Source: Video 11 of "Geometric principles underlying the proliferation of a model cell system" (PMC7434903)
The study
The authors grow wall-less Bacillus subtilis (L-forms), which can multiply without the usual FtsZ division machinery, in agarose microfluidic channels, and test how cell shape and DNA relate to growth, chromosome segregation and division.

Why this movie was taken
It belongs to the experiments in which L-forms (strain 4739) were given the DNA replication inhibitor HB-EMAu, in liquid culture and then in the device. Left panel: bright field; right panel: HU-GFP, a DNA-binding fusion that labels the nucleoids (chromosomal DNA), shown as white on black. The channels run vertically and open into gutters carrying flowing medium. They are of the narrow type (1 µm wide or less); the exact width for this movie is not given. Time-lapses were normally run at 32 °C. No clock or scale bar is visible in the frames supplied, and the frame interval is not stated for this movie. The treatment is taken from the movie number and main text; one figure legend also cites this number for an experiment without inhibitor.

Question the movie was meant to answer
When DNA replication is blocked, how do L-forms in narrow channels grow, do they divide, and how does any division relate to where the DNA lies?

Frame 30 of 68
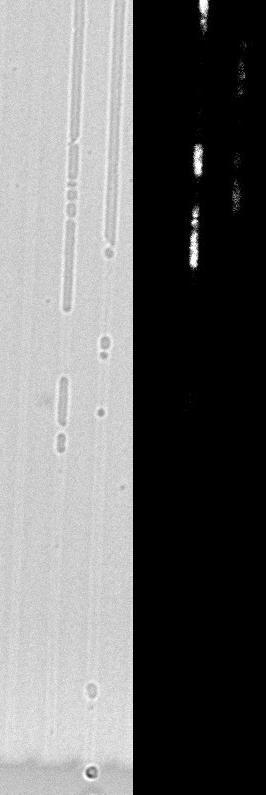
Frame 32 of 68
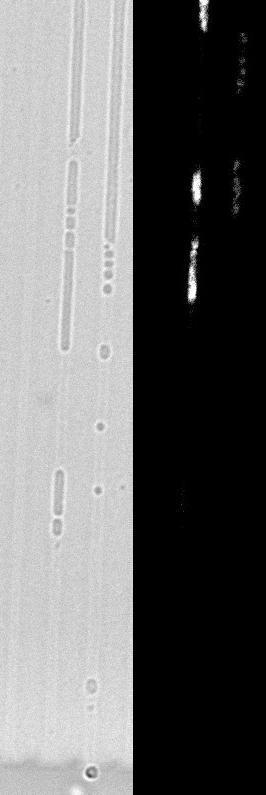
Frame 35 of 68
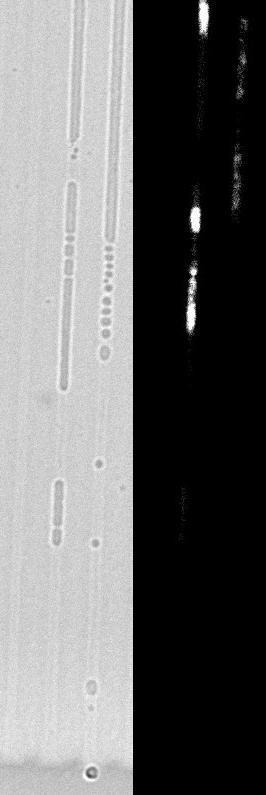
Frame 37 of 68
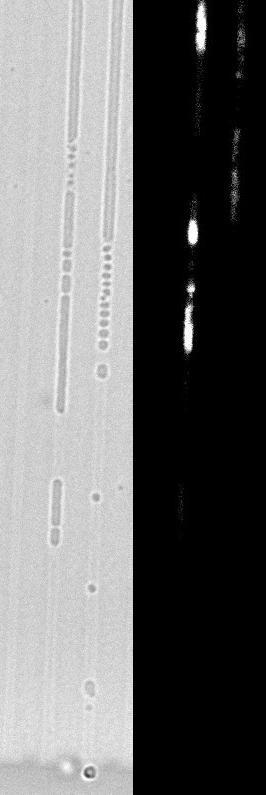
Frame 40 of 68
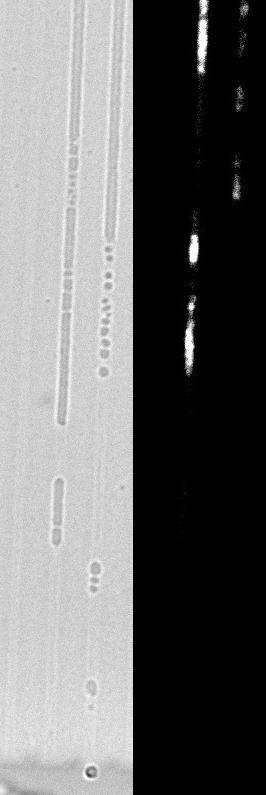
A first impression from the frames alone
Two adjacent cells under the same nominal treatment show opposite DNA trends. Seen: in the original cell, labelled DNA becomes sparse and stays dim. In the neighbouring parent, the part just upstream of the pinch is mostly DNA-poor at frames 30–33, but by frames 62–68 a bright HU-GFP stretch runs without clear gaps from the field edge to the pinch. Inference: the obstruction may act as a filter that lets DNA-poor cytoplasm leak past as vesicles while chromosomes pile up behind it, raising DNA per length without replication. The competing reading is that replication is incompletely blocked in this cell, which matters because the treatment assignment is uncertain. The summary's statement that chromosomes do not evidently multiply rests mainly on the original cell.

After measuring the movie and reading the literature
Bright streak is probably mostly unbound label
In the one pinched L-form examined, the bright chromosome mass halts short of the pinch and the last stretch fills with a smooth glow that brightens with the beads beyond it, which looks more like surplus DNA label than chromosomes piling up or being copied, although no independent DNA stain is available to prove it.

What cannot be tested comes first: the movie has no independent DNA stain, replisome marker or view of the whole parent, so whether the late glow is DNA cannot be settled. The case rests on one pinched parent and one neighbour.

The first reader saw the original cell's DNA stay sparse while the neighbouring parent filled with HU-GFP up to its pinch. The picture is real, but the bright stretch is not one thing. A saturated nucleoid block enters from the field edge, advances to y≈91-96 by frames 50-58 and halts 40-60 pixels short of the pinch; its edge is still visible at frame 68. The last stretch is a plateau, smoother than similarly bright nucleoid in the other cell in 25 of 25 frames, although the saturated block is smooth too. It rises with the beads beyond the pinch (r 0.98; 5.4- and 8.4-fold), partly through shared flicker.

Nor are the trends opposite over frames 30-68. The original cell's window rises 33k to 79k and then stays flat; its fall was earlier. While wholly in view it lengthened by about half with about 8-10 clumps, and DNA later left through the field edge.

Piling up predicts DNA against the pinch and gain only behind it. Instead the block stops short, two nucleoid groups had already passed by frame 30, and signal beyond the pinch rises in proportion, though saturation blunts that ratio. Replication predicts multiplying nucleoids: two groups below the pinch stay two for 102 minutes, against 19 to 35 in 45 minutes in untreated Movie 4. They do lengthen, so partial replication stays open.

The best inference is surplus HU-GFP in DNA-poor cytoplasm. For it: the original cell's DNA-poor tip also rises, 11 to 87, and one of three Movie 13 cells fills late around a single nucleoid. Against it: the original cell's beads stay dark, the neighbour's far tail rises irregularly, Movie 12 shows no rise, and the other Movie 13 cells fade late.

The source paper reports pearling beside nucleoids and, in untreated cells, nucleoid mass excluded from entry. Fig. 5d shows dim label in DNA-less beads; Fig. 6 and Supplementary Fig. 5 show single nucleoids retreating from a new division site. None treats this streak. What remains is a caution for this movie: HU-GFP brightness there is not a safe measure of DNA.

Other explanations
1. Filter: chromosomes pile up behind the pinch while cytoplasm leaks past (about 10%). For: beads form there; the block moves towards the pinch until f50. Against: the block halts short of it and the stretch touching the pinch is smooth; two nucleoid groups had already passed the same pinch by f30; signal beyond the pinch rises too. Conservation of DNA is untestable because the parent leaves the frame.

2. Incomplete block, DNA replicating in L (about 15%). For: the upstream block lengthens; the two block groups below the pinch lengthen from 28 and 38-40 px (f34) to 56 and 84 px (f68). Against: 2 groups stay 2 for 102 min with gaps closing, whereas Movie 4 nucleoids go 19 to 35 in 45 min; saturation inflates length; a single, undivided nucleoid in Movie 13 also gained green area, 176 to 512 px with diffuse signal included late. Re-replication within unseparated nucleoids is not excluded.

3. Dispersed DNA in the plateau (within the remaining uncertainty, about 5%). Smoothness and matching bead signal argue against it, not decisively.

4. Display, focus or exposure alone (about 5%). For: clipping, saturation, shared flicker. Against: the plateau rises 5.4-fold while R is flat over f42-68.

5. No inhibitor present (<2%): the movie description states HB-EMAu throughout.

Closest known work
Nearest opened paper: PMC7434903 (source). Same cells: DNA-less pearling beside nucleoids, nucleoid mass excluded from entry (untreated), nucleoids moving away from a new division site (inhibited). Left over: only the smooth rise of HU-GFP in one parent and its beads, whose cause is untested.

PMC11666246 (opened, passages only): replication-blocked E. coli keep growing with one HU-labelled nucleoid, and the dnaC2 block is leaky between cells. Same: growth without DNA and uneven blocking. Differs: walled E. coli, no pinches, no free-HU account in the passages read.

PMC7376268 (abstract only): DNA synthesis block transiently increases residual division in E. coli, with anucleate cells later. Differs: walled cells.

PMC12014288 (abstract only): HU binds transiently across the pneumococcal nucleoid. Differs: no inhibitor time course.

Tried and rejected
Total HU-GFP in the L parent as a DNA measure: rejected, the parent crosses the field edge and is saturated. Late clump counts in L: rejected, saturation merges clumps. Side-of-channel pixels as an unsaturated proxy: rejected, they follow sideways drift and focus. R clump count: approximate, a few peaks lie away from the cell. Movie 4 counts before 45 min: rejected, early saturation. Smoothness alone as proof of no DNA: rejected, the saturated block is also smooth. R beads as a repeat of the glow: came out negative.

